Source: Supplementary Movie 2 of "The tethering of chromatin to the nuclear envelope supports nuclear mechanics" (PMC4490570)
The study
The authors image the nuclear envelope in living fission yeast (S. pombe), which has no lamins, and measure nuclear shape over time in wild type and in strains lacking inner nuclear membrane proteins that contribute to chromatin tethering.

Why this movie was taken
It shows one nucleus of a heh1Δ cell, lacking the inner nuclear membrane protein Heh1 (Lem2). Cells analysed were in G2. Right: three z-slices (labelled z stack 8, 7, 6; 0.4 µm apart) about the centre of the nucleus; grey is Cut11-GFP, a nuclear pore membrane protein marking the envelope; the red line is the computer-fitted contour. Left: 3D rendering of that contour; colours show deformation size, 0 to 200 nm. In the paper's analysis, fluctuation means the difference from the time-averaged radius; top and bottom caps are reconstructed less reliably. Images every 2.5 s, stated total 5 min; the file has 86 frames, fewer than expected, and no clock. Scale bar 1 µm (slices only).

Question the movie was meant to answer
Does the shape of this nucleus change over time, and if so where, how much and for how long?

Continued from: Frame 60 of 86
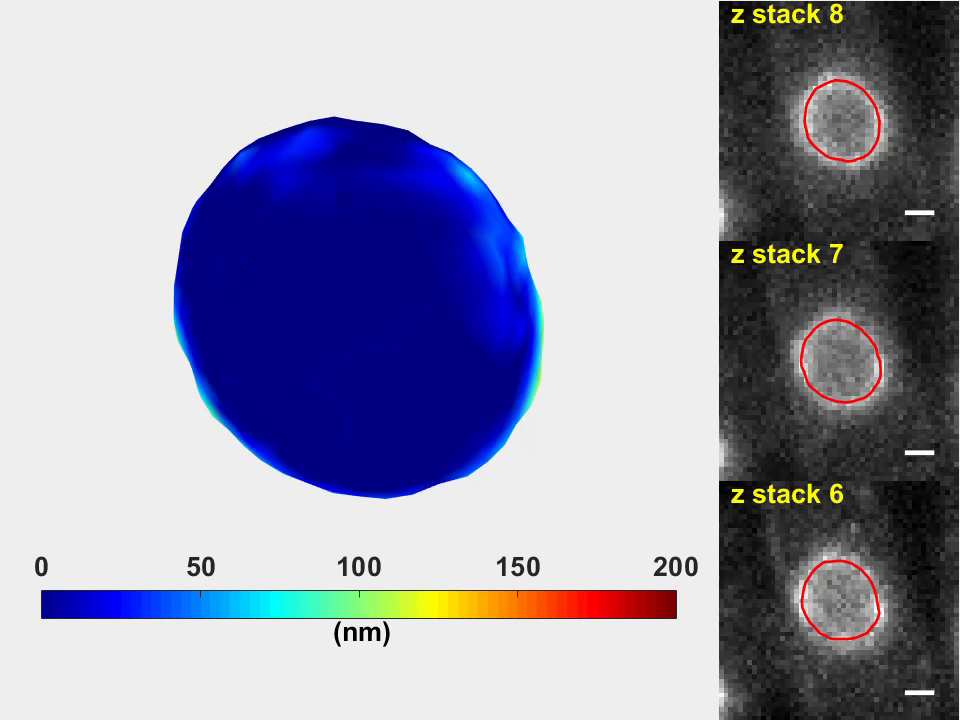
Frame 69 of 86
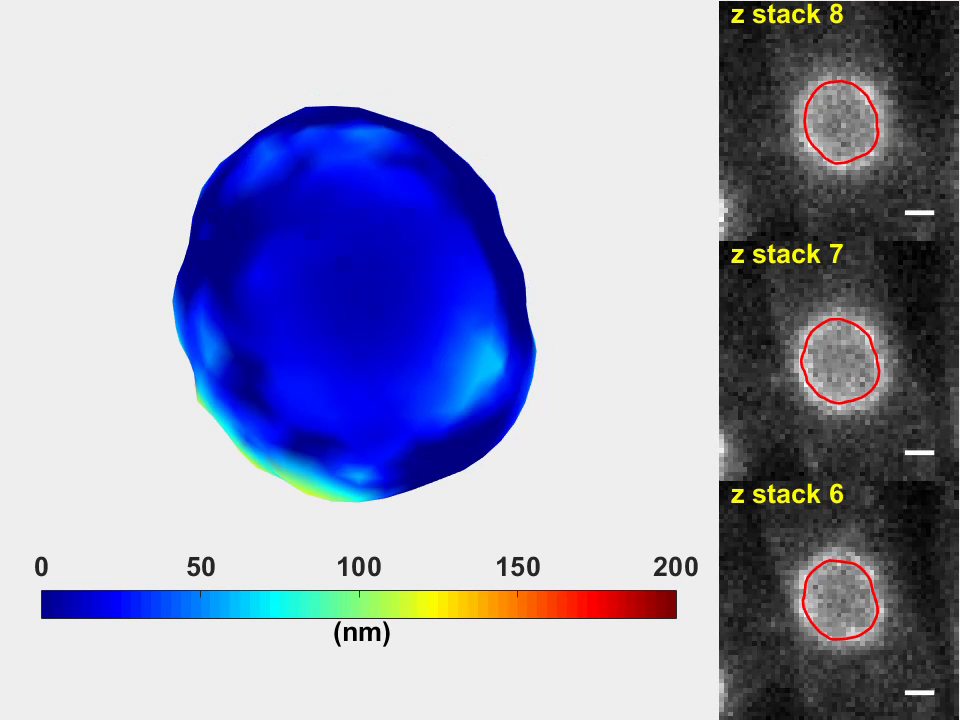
The heh1Δ envelope holds a local displacement on the flank beside the far end for many seconds, then weakens there as another site rises on the opposite flank. The flank stays near 85 to 120 nm for about 20 seconds at the nominal rate, with the Cut11 contours outside their average in every slice set. By now it looks flat along the rendered outline, leaving a 60 to 70 nm patch on the visible face, but the mid-plane contours still stand about 35 nm outward, so the release is partial.

The opposite flank looks briefly dented in the rendering, which the scale does not register. Its lower part then rises to about 100 to 120 nm and the slices follow, by about 75 nm at first and 35 nm now, so this is real displacement. The recurrent end's flare of about 100 nm appears in a single frame in which the whole nucleus moves some 90 nm toward that end and then back, so it is movement rather than a bulge.

A microtubule push that is weakening could explain the lasting displacement, with chromatin motion possible. Neither is labelled, and a slow rounding of the nucleus, which carries both flanks outward, would also contribute.

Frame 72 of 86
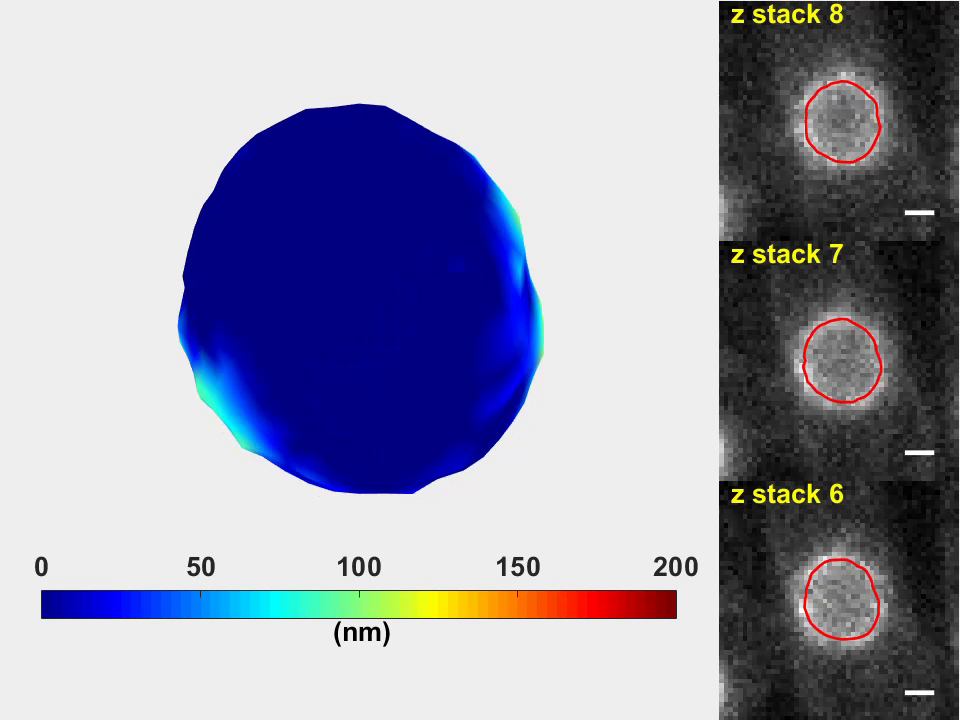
The heh1Δ nucleus shifts back and forth while both flanks stay raised, so displacement seems to move around it within seconds. On the scale, the newly raised flank holds about 100 nm for one more frame, then falls below 70 nm as the diagonally opposite side flares to about 120 nm; one step later that flare is largely gone and the first flank is back at about 90 nm. In the flare frame the centre of the nucleus moves about 60 to 80 nm toward the flaring side, and measured from its own centre the slice contours show no flare there. The raised flank meanwhile stays about 55 to 80 nm outward at mid-plane. This exchange is therefore movement of the nucleus, not two separate pushes.

The flank beside the far end dips and then regains about 90 to 100 nm over nominally 5 seconds, and the slices agree that it is outward again. Both flanks are displaced together, which a sideways shift alone cannot explain, so slight broadening of the nucleus is the best-supported change; renewed microtubule or chromatin force there is a guess. The weak band on the visible face comes and goes on alternate frames with little mid-plane change, again favouring axial shift or cap fitting.

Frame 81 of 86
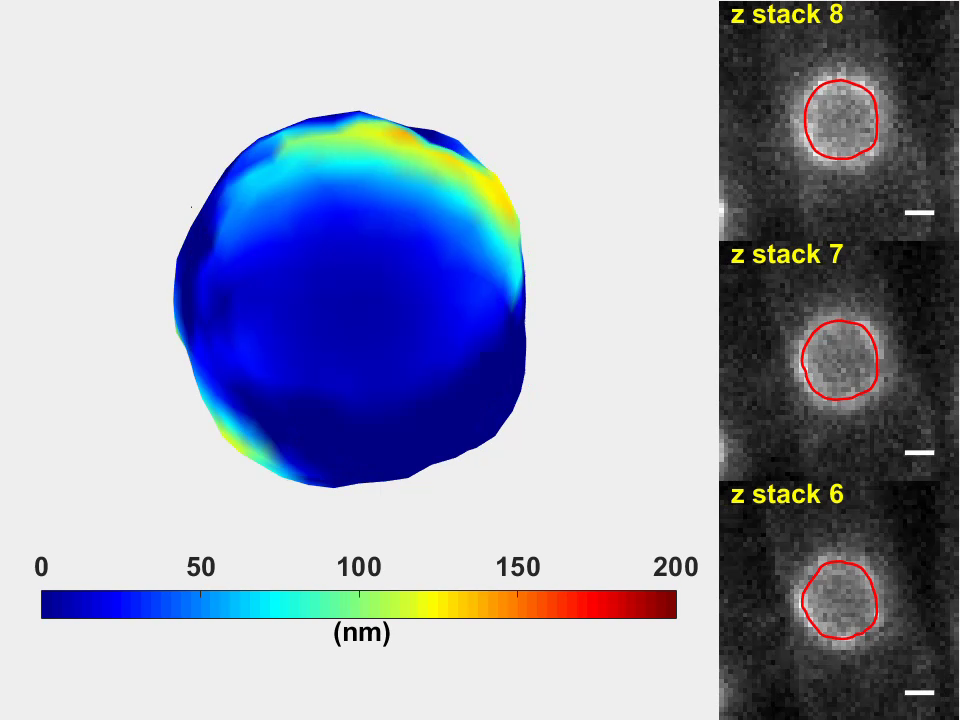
The heh1Δ envelope builds a new local bulge at one shoulder and holds it, while the nucleus as a whole approaches a circle. The shoulder is nearly flat early on, jumps to about 115 nm in one frame, stays near 100 to 115 nm, peaks at about 165 nm and then varies between about 45 and 140 nm. The 45 nm dip lasts one frame and comes as the nucleus shifts about 35 nm away; the slice contours keep the shoulder about 40 to 90 nm outward throughout, for some 15 to 20 seconds at the nominal rate. Persistence fits a sustained push, probably by microtubules on weakly tethered membrane; chromatin pressure could also do this.

The adjacent end is not a bulge. It reads about 165 nm at one moment, vanishes one step later and is now near 140 nm, yet the mid-plane contours there lie about 20 to 80 nm inside their average, so axial shift or cap fitting is the better explanation. The flank below the shoulder alternates on the scale, and its lower part is drawn in by about 70 nm.

The diagonally opposite side is raised to about 120 nm, supported by the slices. This does not mean the nucleus is lengthening: its length-to-width ratio has fallen to about 1.06. The two raised sides are ones that were drawn in early in the movie, while the ends now sit inside their average.

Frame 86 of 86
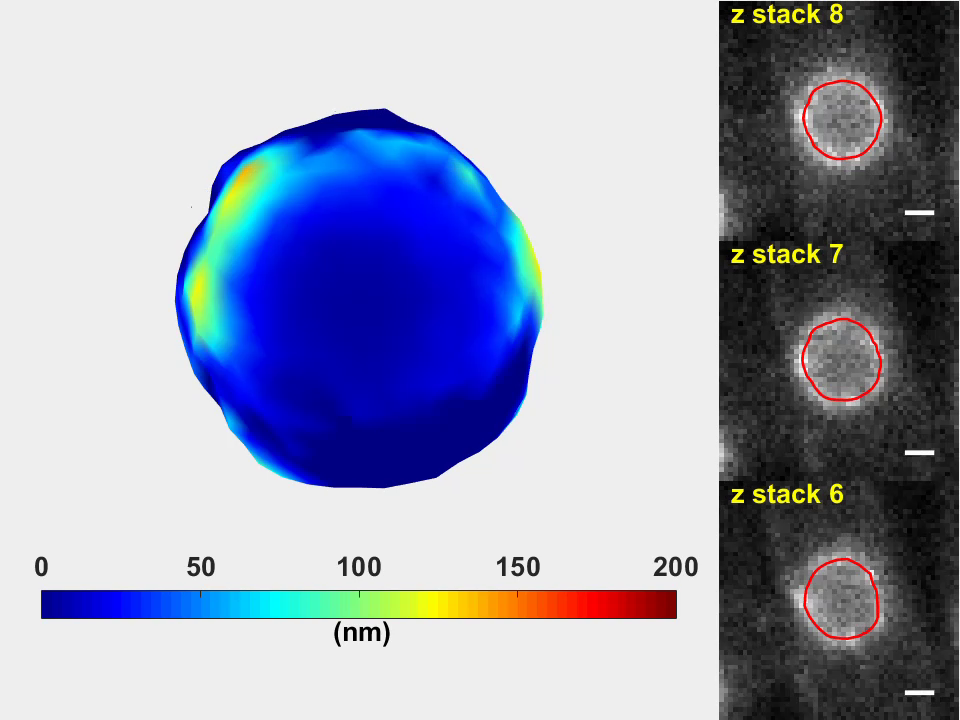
The heh1Δ envelope partly releases its shoulder bulge, and displacement moves onto the flank below. The shoulder falls from about 130 nm to 95 nm in one step and to about 45 nm two steps later, then returns to about 120 nm for a frame, so the release is incomplete; the slice contours there shrink from about 75 to 25 to 40 nm outward. The flank, previously pulled in along its lower part, climbs to about 110 nm. Its rendered outline and the slice contours move outward with it, from roughly 30 to 75 nm, so this is real displacement, through a new push or redistribution of membrane at nearly constant volume.

The opposite side flickers between about 40 and 110 nm and ends low. The final 140 nm rise on the other flank lies inside an almost unmoved outline, alongside the returning band, and has no match at mid-plane, so it is doubtful.

Over the movie the nucleus keeps its size and closed envelope while bulges of about 100 to 150 nm come and go over seconds to tens of seconds, and its form changes from clearly elongated, about 1.25 times longer than wide, to nearly round, about 1.07. Within this movie, without labelled microtubules or a normal nucleus, neither Heh1 loss nor a force source can be assigned.

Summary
In this lamin-free heh1Δ nucleus, the pore-studded envelope stays closed and its mid-plane size steady while its surface deforms locally and recovers. At the nominal 2.5 s per frame, the 86 frames cover about 3.5 min. One end is raised for about the first 40 s (frames 1 to 17) while a flank is drawn in. A shoulder of the other end then holds 110 to 155 nm for about 15 s (to frame 23), falls, rebounds near 75 s and is gone by about 82 s. From then the opposite shoulder of that end bulges, around 93 s and 103 to 115 s. A flank beside the first end stays raised for about 20 s (frames 60 to 68), and a last shoulder for about 15 to 20 s (frames 74 to 81). Meanwhile the nucleus goes from about 1.25 times longer than wide to nearly round.

These changes fit a deformable membrane under intermittent local force. From other work, growing microtubule bundles push on this envelope and tethered chromatin supports it [PMC6829894]. Neither was labelled, so the force source and the effect of Heh1 loss remain guesses.

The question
Yes, this nucleus changes shape. Displacements are mostly local, at ends, shoulders and flanks, typically 100 to 150 nm on the scale. Many last one or two frames; the best supported last about 15 to 40 s, in frames 1 to 17, 17 to 23, 42 to 47, 60 to 68 and 74 to 81, where slice contours agree. Inward movement also occurs: flanks lie 50 to 140 nm inside their average in the slices, which the zero-based scale hides. Several exchanges between opposite sides, notably frames 51 to 53, 57 to 59, 67 and 70 to 71, accompany shifts of the whole nucleus by 60 to 120 nm. The band on the visible face and the 190 nm peak (frame 50) probably reflect axial shift or fitting. In the study's wild-type movie, the mid-plane rim varies less, about 26 nm against 45 nm here (24 against 34 nm after removing linear drift). That is one nucleus each, so it is only suggestive.

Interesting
First, the nucleus rounds up slowly. The length-to-width ratio falls from about 1.26 (first 15 frames) through 1.13 (frames 47 to 57) to 1.09 (last 15 frames; 1.04 to 1.11 at frame 86), in slices and rendering alike, while the wild-type nucleus stays near 1.11. Relaxing force along the long axis or slow rotation could explain this. Because displacement is measured from the time average, such drift raises the ends early and the flanks late. Confidence is high that it happens and low for its cause; longer recordings with the spindle pole body marked would test it.

Second, the main bulge does not stay in one place. It passes from one end to one shoulder of the other end, then across the tip to the opposite shoulder, where it recurs, while the first shoulder turns inward. That argues against a single fixed weak patch and fits different microtubule bundles or a tilting nucleus. Confidence is moderate; imaging tubulin, the spindle pole body and centromeres alongside Cut11, with and without microtubule depolymerisation, would test it.

Third, rises and falls are about equally fast: steps larger than 60 nm outward and inward are equally common. There is no sign of slow push and sudden recoil at this frame interval. Confidence is moderate; faster imaging with labelled microtubules could still reveal it.

